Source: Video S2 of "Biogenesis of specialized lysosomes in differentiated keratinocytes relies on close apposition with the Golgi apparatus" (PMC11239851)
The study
The authors culture human neonatal primary skin keratinocytes, either keep them proliferating or make them differentiate by raising calcium to 2 mM for about 48-60 h, and compare the Golgi and the lysosomes in the two states using light and electron microscopy, knockdowns and inhibitors.

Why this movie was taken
It is part of the work on GRASP65, a peripheral Golgi membrane protein known for linking Golgi stacks. Live differentiated keratinocytes were transfected with GRASP65-GFP (green) and LAMP1-RFP (red, a membrane protein of late endosomes and lysosomes). Both are expressed from introduced constructs, with no knockdown or drug. Single merged two-colour panel; the matching figure was imaged by Airyscan super-resolution confocal at 63X. There are 20 frames; the printed clock runs from 0 to 264 s, so about 14 s apart if evenly spaced. Scale bar 10 µm.

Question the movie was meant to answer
Where is GRASP65 in a living differentiated keratinocyte, what shapes does its signal take, and how is it placed relative to LAMP1-labelled structures over time?

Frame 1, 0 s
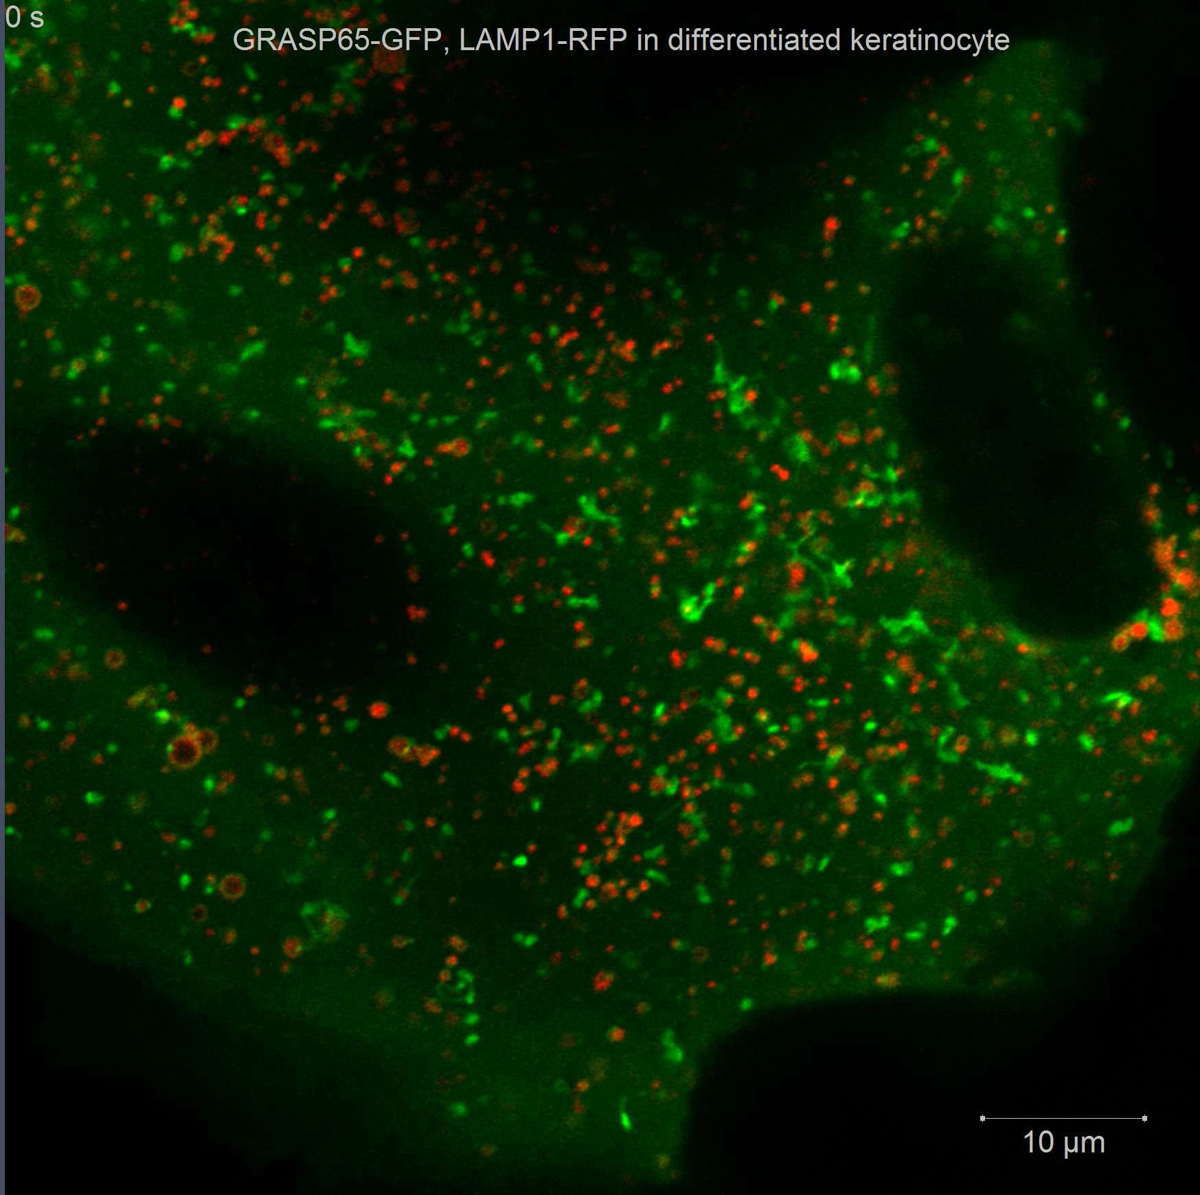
The cell is a human keratinocyte pushed by high calcium toward the barrier-forming state, in which secretion and degradation are both remodelled. GRASP65 is normally held on the cytosolic face of Golgi membranes by a lipid anchor and GM130 (PMC4701983). It pairs across neighbouring membranes, helping to stack cisternae and link stacks, and in many cultured cells the result is a compact ribbon beside the nucleus. LAMP1 spans the limiting membrane of late endosomes and lysosomes, which receive hydrolases made through the Golgi. The movie asks what form the GRASP65 membranes take here and whether they stay with lysosomes.

At this moment no single juxtanuclear ribbon is visible. GRASP65 sits on scattered puncta, short rods and branched pieces up to a few micrometres long, reaching well into the periphery, so its Golgi membranes are probably dispersed. Its diffuse signal suggests a cytosolic pool, perhaps enlarged by overexpression, and leaves two nuclei dark. That pool grows brighter toward the right-hand nucleus without a sharp step, so this may be one binucleate cell of uneven thickness or two abutting or overlapping cells. LAMP1 outlines several hundred small lysosomes spread through the same cytoplasm, a few rings 1–2 µm wide, and one dense knot beside the right-hand nucleus. Many GRASP65 pieces lie against lysosomes, including a hook that already bends around one, but in such crowded cytoplasm one frame cannot separate attachment from chance proximity.

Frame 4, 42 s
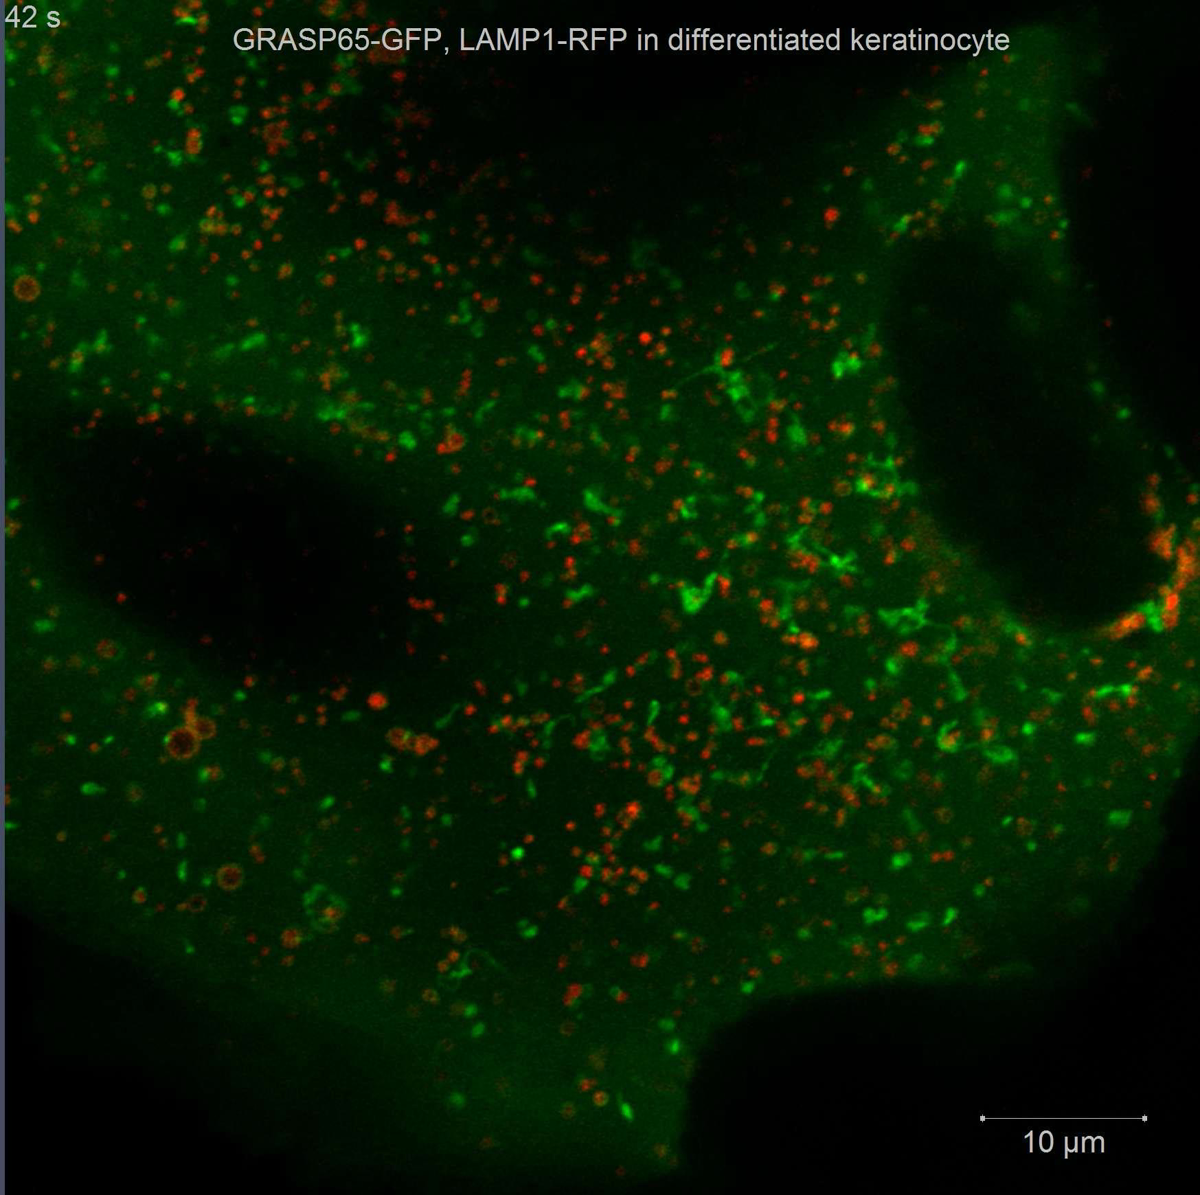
The dispersed GRASP65 membranes hold their places but keep remodelling. The larger branched pieces between the two nuclei are still recognisable after 42 s, while thin processes grow from some of them. The piece near the upper part of the cell has put out two fine tubules on opposite sides, each about 3–4 µm long at 42 s. The mesh-like piece below the right-hand nucleus is joined throughout to a curved neighbour by a thin strand, and a fainter strand appears by 28 s between the bright body farther left and a nearby punctum. A rod beside the hook bends and then shortens into a compact body. Such tubules are probably drawn out along microtubules by motors, as Golgi tubules are in other cells, so these look like live membranes rather than inert aggregates.

Many small LAMP1 lysosomes change neighbours, whereas the large rings and the juxtanuclear cluster barely move. A ring-like GRASP65 structure below the left-hand nucleus keeps LAMP1 signal beside it throughout, and the hook closes further around the lysosome it already held at 0 s. That favours lasting contact at some sites, but tethering or shared membrane remains unproven.

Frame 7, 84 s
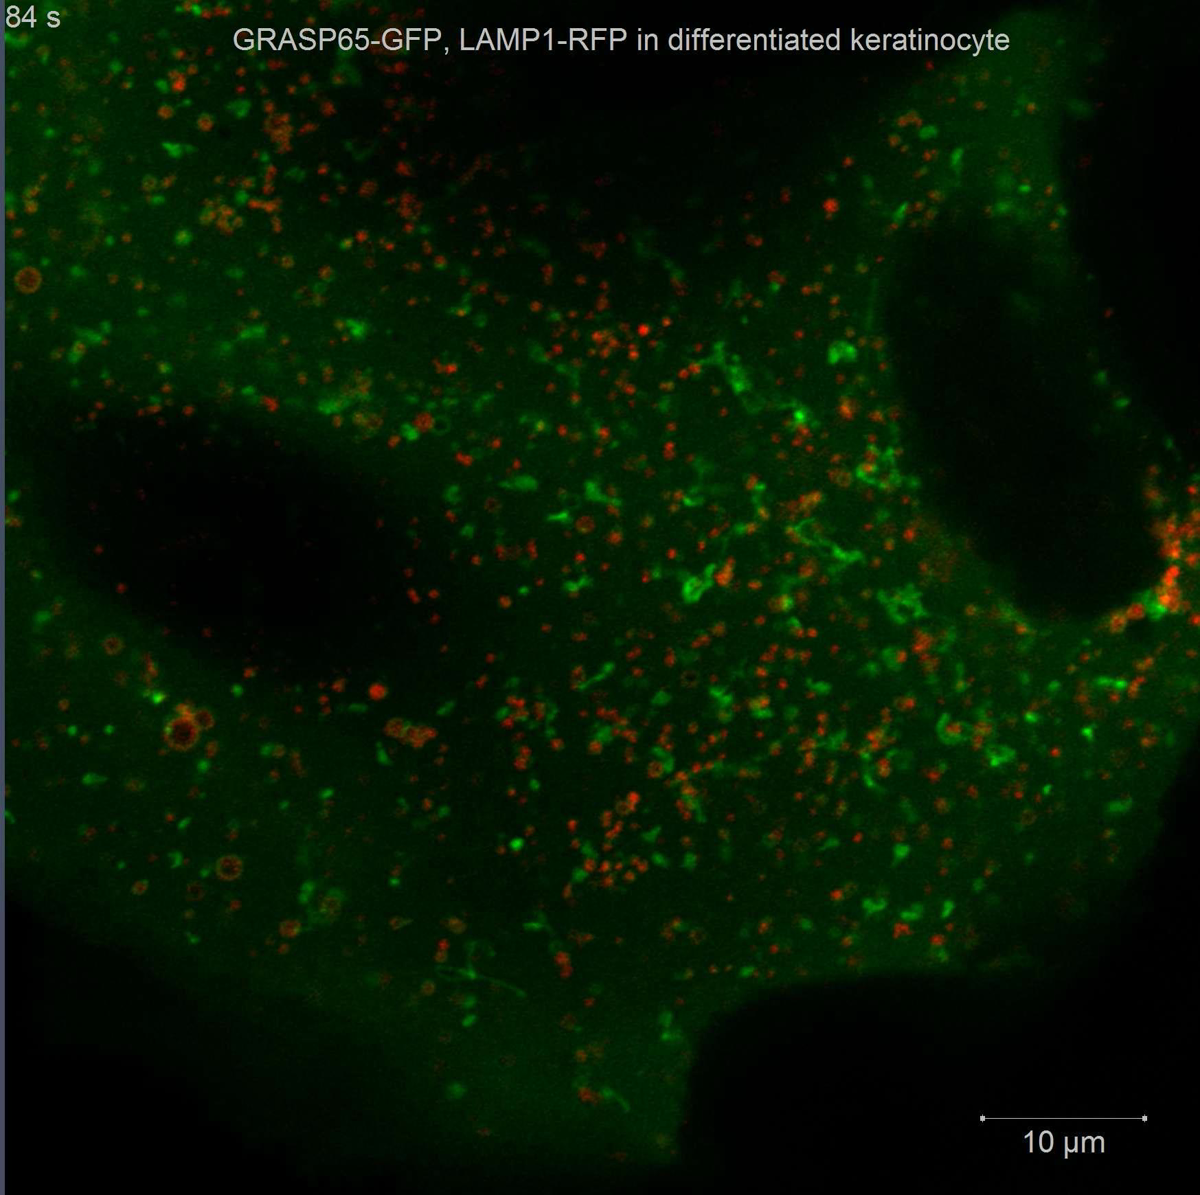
The GRASP65 membranes extend and withdraw tubules while their larger bodies stay put, so the dispersed Golgi pieces look anchored but flexible. The upper piece has lost one of its two long tubules by 56 s. The opposite one forks, and by 84 s its outer part has faded to a short stub. A thin curved link to a neighbouring bright body, missing since 42 s, is visible again at 84 s. Below the right-hand nucleus, the mesh opens a wider hole and the strand to its curved neighbour dims by about half without clearly breaking. The compact body beside the hook sprouts arms by 70 s and forms an open loop by 84 s, while the branched piece farther in lies as a hairpin of two parallel strands. Near the lower edge, a curled thread straightens to about 5 µm. Motor pulling and membrane tension probably drive these changes; apparent links could allow exchange, but fusion is not resolved.

Some lysosome contacts last through these shape changes. The hook keeps a LAMP1 body in its mouth in every frame. The cup-shaped mesh touching the right-hand nucleus encloses two LAMP1 bodies at 56 s and at least one at 84 s, so its contact is altered but not lost.

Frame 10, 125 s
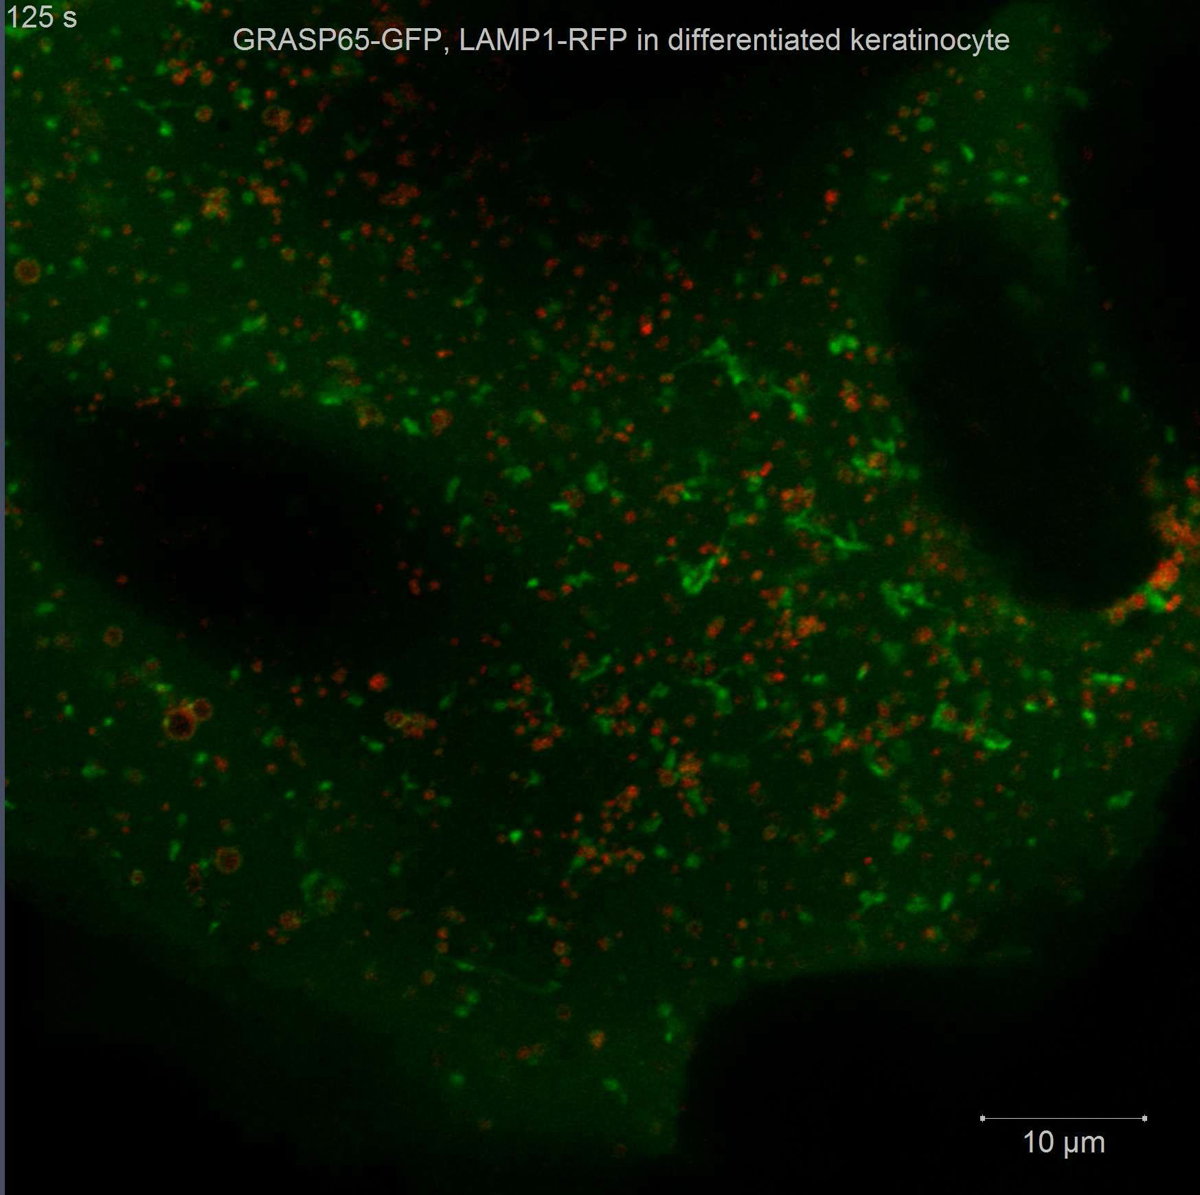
The dispersed Golgi pieces keep cycling through tubule growth and retraction without moving toward a common centre. The upper GRASP65 piece, reduced to a stub on one side at 84 s, has a thin straight tubule there again from 111 s, while the link to its neighbour remains visible. The two strands of the hairpin draw together into a single bridge by 125 s, making a branched thread. The bright body to its left becomes joined to a nearby GRASP65 punctum by a clear continuous strand about 2 µm long, along the line where a fainter one had shown. The thread near the lower edge now curves over about 7 µm. Growth from bodies that barely move fits intermittent motor pulling from an anchored membrane, although motors and microtubules are unlabelled.

The cup-shaped mesh touching the right-hand nucleus keeps LAMP1 signal within it at every time point. The hook also still holds a LAMP1 body as it becomes angular and extends toward a neighbouring piece. Small lysosomes reshuffle around both sites, so retention in these two pockets contrasts with their movement elsewhere; this fits attachment or simple caging by the curved membrane.

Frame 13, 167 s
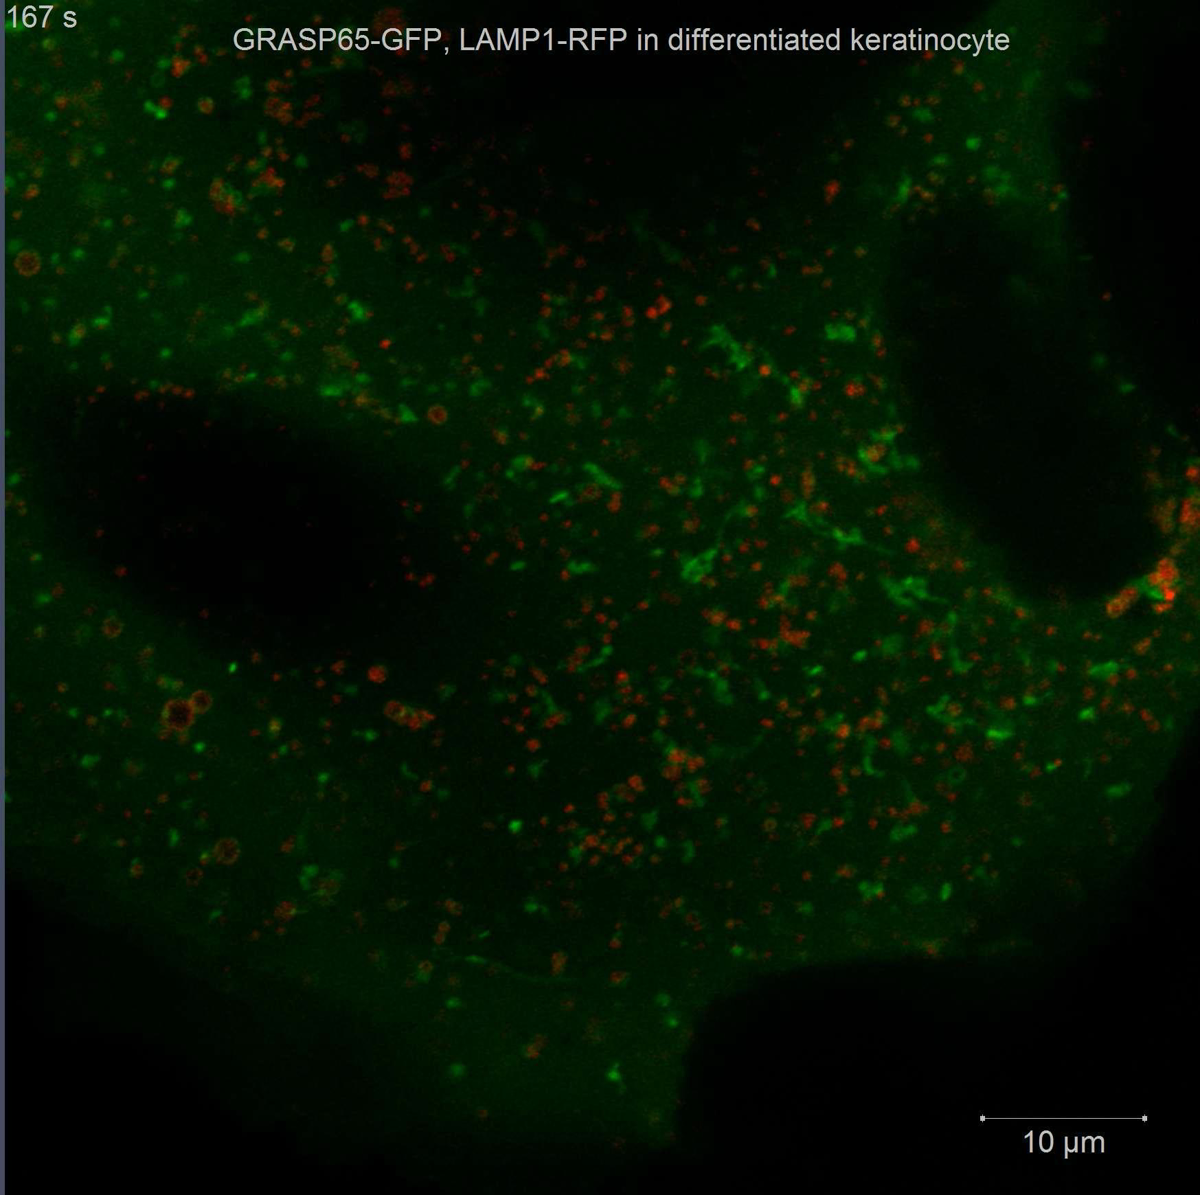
The dispersed Golgi pieces go on changing shape in place, with no sign of gathering into a ribbon. The upper GRASP65 piece still has its tubule at 139 s, withdraws most of it by 153 s and is left with a short blunt process by 167 s, still close to its linked neighbour. The bright body left of the branched thread opens into a small loop at 139–153 s, and its thin strand to the nearby punctum stays continuous at 167 s, so this link outlasts the change in the body itself. The branched thread gains a fine tail toward the right-hand nucleus, and the thread near the lower edge lengthens to about 9 µm. Growth at some sites beside withdrawal at others fits local pulling against membrane tension, probably with the cisternal bodies held in place.

From 139 s a LAMP1 body sits in the gap between the upper piece and its neighbour and scarcely moves to 167 s. The cup-shaped mesh touching the right-hand nucleus and the hook keep LAMP1 signal at every time point, and a GRASP65 body stays embedded in the juxtanuclear lysosome cluster. Nearby small lysosomes reshuffle meanwhile. This strengthens the case for lasting association at selected sites, though it does not show a tether or exchange of cargo.

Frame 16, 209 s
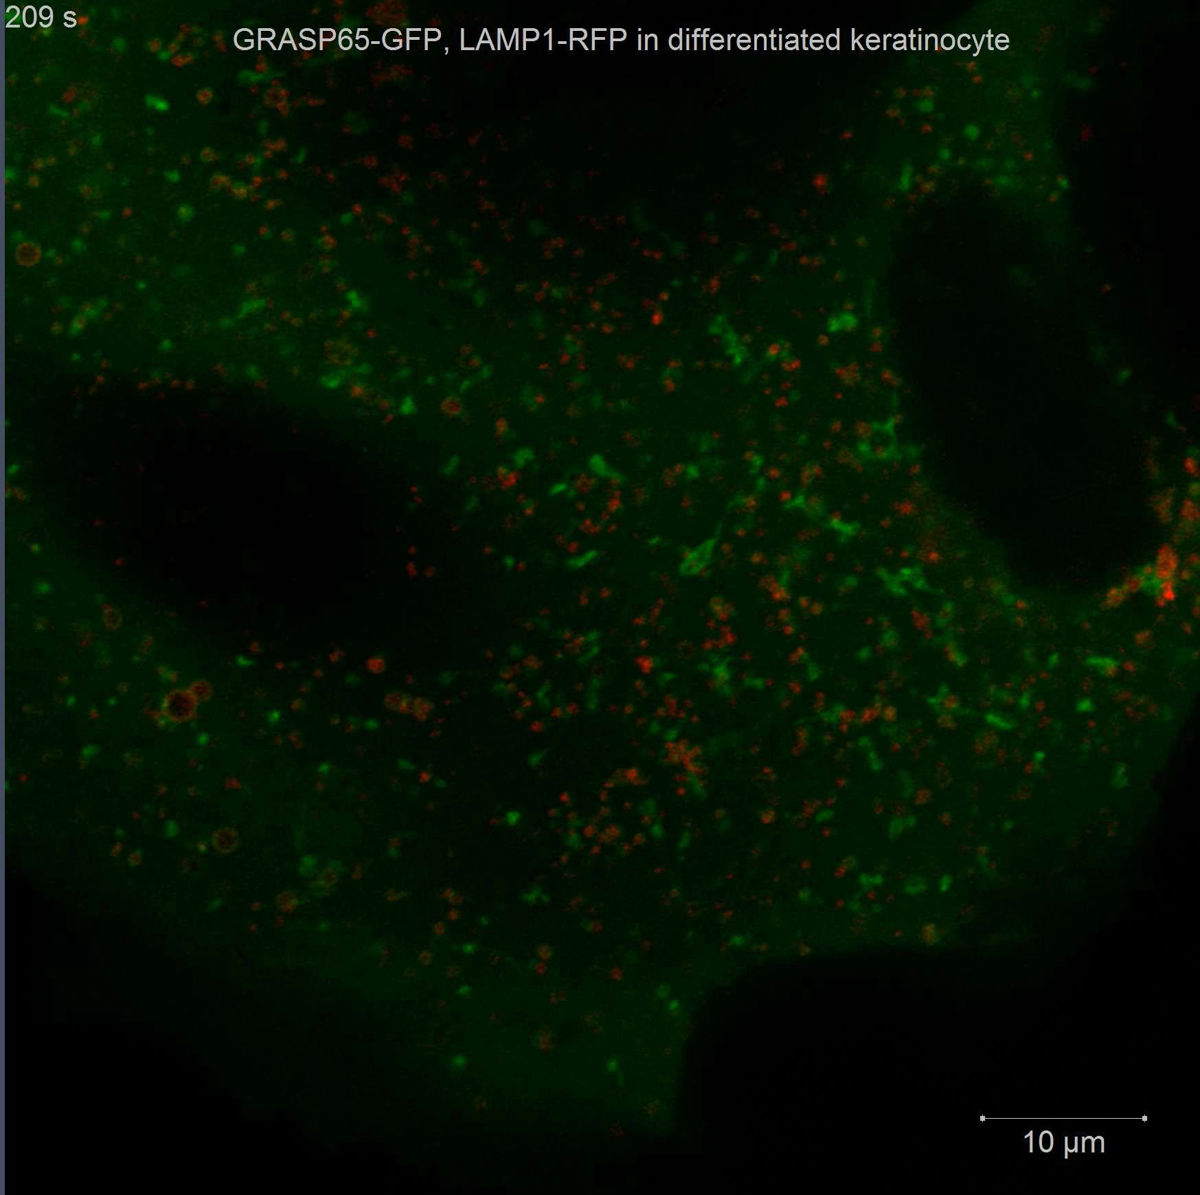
The dispersed Golgi pieces keep remodelling without moving together, and one thin connection proves long-lived. The bright GRASP65 body left of the branched thread stays joined to its neighbouring punctum at 181, 195 and 209 s, so this strand has now lasted more than 80 s. A bridge held at both ends would persist like this, although the movie cannot show whether the two membranes are continuous. Other parts change. The upper piece's neighbour fades after 181 s, the branched thread looks thin and fuzzy between its bright parts, especially at 195 s, and the long thread near the lower edge is reduced to its bright knot by 209 s. These could be retraction, or membrane leaving the focal plane. The rod below the right-hand nucleus kinks into a V at 195 s and is nearly straight again at 209 s, so it flexes rapidly.

In the cup-shaped mesh touching the right-hand nucleus, the LAMP1 body that had sat inside shifts by nearly 1 µm to the upper arm by 195 s and remains against it at 209 s. It has changed its place on the mesh rather than left. The hook keeps its LAMP1 body, and the GRASP65 body in the juxtanuclear lysosome cluster remains, favouring durable association at those sites.

